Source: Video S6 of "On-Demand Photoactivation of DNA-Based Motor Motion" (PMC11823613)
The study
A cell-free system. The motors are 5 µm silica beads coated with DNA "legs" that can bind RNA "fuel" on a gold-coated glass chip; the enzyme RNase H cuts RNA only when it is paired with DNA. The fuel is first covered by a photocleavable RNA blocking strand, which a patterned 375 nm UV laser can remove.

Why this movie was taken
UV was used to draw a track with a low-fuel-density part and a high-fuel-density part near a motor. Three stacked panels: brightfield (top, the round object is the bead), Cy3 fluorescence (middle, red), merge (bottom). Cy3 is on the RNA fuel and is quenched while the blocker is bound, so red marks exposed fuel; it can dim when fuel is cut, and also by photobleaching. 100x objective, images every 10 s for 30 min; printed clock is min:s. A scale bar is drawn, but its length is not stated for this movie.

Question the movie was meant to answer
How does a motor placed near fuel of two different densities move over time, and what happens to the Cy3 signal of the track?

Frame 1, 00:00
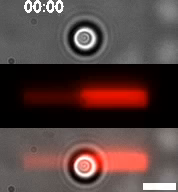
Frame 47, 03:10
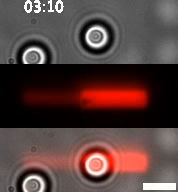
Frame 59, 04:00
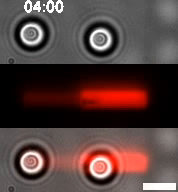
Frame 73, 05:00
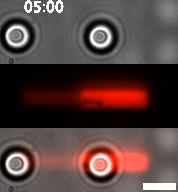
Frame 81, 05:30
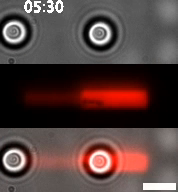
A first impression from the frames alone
The motor sweeps back and forth across the track's width while advancing only about one bead width. Seen: the bead starts toward one long edge (first line), crosses to the opposite edge (gap visible by 06:40, bead near that edge to about 11:00), returns to the midline and deeper (13:20), swings back to its starting edge (about 15:20 to 17:30), then moves toward the opposite edge again (22:50). The Cy3-poor area grows from a thin line into a patch spanning most of the track. Inference: the contact footprint is much narrower than the track, so the nearest uncut RNA often lies to the side. Forward speed may then depend on track width relative to footprint width as well as on fuel density. This would be a simple design rule for light-written tracks. It is one motor with few reversals, so chance wandering remains possible.

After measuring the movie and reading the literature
Rolling DNA motor wanders sideways on wide track
One 5 µm rolling DNA bead on a light-written fuel track about 2.7 µm wide crossed the midline three times and advanced only about one bead width in 30 minutes; the authors already explain such turning by tracks wider than the motor's contact patch, and this movie cannot show that track width sets the speed.

What cannot be claimed comes first. No movie here varies track width at fixed fuel density, so the proposed design rule is untested. The one statistical test of the sideways reversals went against it: three crossings are what a confined walk made from the bead's own steps gives (mean 2.1-2.7).

The observation itself stands, for 1 of 1 on-track motor. The motor is a glass bead that rolls by binding RNA that is cut away behind it. Corrected for a slow drift of the fluorescent pattern, it ranged from -1.2 to +1.1 µm about the midline of a 2.7 µm track, crossed it three times and ended 4.6 µm further along after a 32 µm path. The Cy3-poor patch grew from a thin line to 8 µm², beyond bleaching.

It is less regular than 'sweeping while advancing'. Nearly all the advance came in three bursts, with no net gain from 13.7 to 27.5 min. Up to 14 min the bead mostly entered fresh fuel. After 23 min, 68% of its positions had already lost over 40% of their signal, and its median step had about halved. Late on it was mostly revisiting cleared ground. Its moves lean toward brighter Cy3, but little beyond what the track edges would produce.

Other movies give a mixed answer on width. On lines about 1.0-1.3 µm wide, 2 of 3 motors ran most of the line at about 1.3 and 2.1 µm/min; the third turned back and stalled. A ring motor held about 2 µm/min on a track nearly 2 µm wide, so width alone does not explain slowness. This motor covered about 0.2 µm/min in its first 9 min. A toy simulation lowered net travel only mildly with width. On a fully opened square, trails look winding and clumped.

The authors already give the explanation: on these tracks motors U-turn, roll over the track and stall in local fuel minima because roughly 1 µm patterning is much larger than the roughly 300 nm footprint, and wide tracks gave less ballistic motion (Fig S7). Fig S6a draws a winding trail in the dense part; S6b seems to show another motor. A protein burnt-bridge motor shows related self-avoiding-like motion and stalling in visited regions.

Verdict: observation confirmed; interpretation partly supported, as a geometric possibility; the idea is in the source paper. Left as new are this motor's numbers. Open is forward speed against track width, with many motors at one fuel density.

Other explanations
1. Chance wandering in a strip, fuel playing no part in the turns. Reflecting walks built from the bead's own lateral steps give 2.1-2.7 crossings on average (5-95% 0-5 or 0-6), so 3 is ordinary. About 55% sufficient for the reversals; it overlaps the best account, so figures do not add up.
2. Fuel-seeking sweep in strict form (first reader). A hand-set toy simulation gives 3.65 crossings (2-7) with fuel-seeking and 0.92 (0-2) without, but the data-based null already gives 3, and late motion is over cleared area. About 25% as an added contribution.
3. Difference between motors, chips, enzyme activity or fuel density makes this motor slow. Not excluded; the ring movie uses the brake design. About 40% as an important contribution.
4. Stage drift. Excluded as the cause: 0.6 µm, one direction; the motion is 2.3 µm and reverses.
5. Photobleaching makes the patch. Excluded: the loss is local and relative to uncut track in the same frame.
6. Repulsion from the low-density side. At most relevant near the junction early; does not account for lateral turns inside the dense part (inference).

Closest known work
Nearest: PMC11823613 (source, opened). Same system and same explanation (track wider than footprint, U-turns, stalls, less ballistic on wide tracks). Left as new: only the numbers for this one motor; no new mechanism.
PMC10891099 (Lawnmower protein motor, opened): burnt-bridge bead, self-avoiding-like on a 2D lawn, guided in 2.2 µm channels, immobile periods in visited regions. Differs: trypsin and peptide, channel confinement; no width series in the passages read.
PMC9228586 (polyvalent hub model, opened by keyword): hub confined to one dimension, so track width is not treated.
Nine searches of open PMC titles and abstracts returned no explicit width-versus-speed study for rolling DNA motors; that is a limited search.

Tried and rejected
Drift as the cause: too small and one-way. Reversals above chance: not found with shuffled or block-shuffled steps. Turning toward remaining fuel: not clear once edges are discounted. Toy simulation: fuel-seeking net travel falls only mildly with width (5.1 µm at 1.0, 4.2 at 2.7, SD about 3), so it does not reproduce the contrast between movies. Ring width: raw half-maximum 2.66 µm is inflated by glow inside the ring; taking the inner baseline from the same profile gives about 1.9 µm by hand. Speed contrast: narrow-line speeds come from running phases of 7-9 min, so the 30-min mean of this motor exaggerates the gap; the early comparison is about 0.2 µm/min. Square movie tracking lost after about 5.7 min, and the 'top line' bead sat at a line end; neither used for speed.

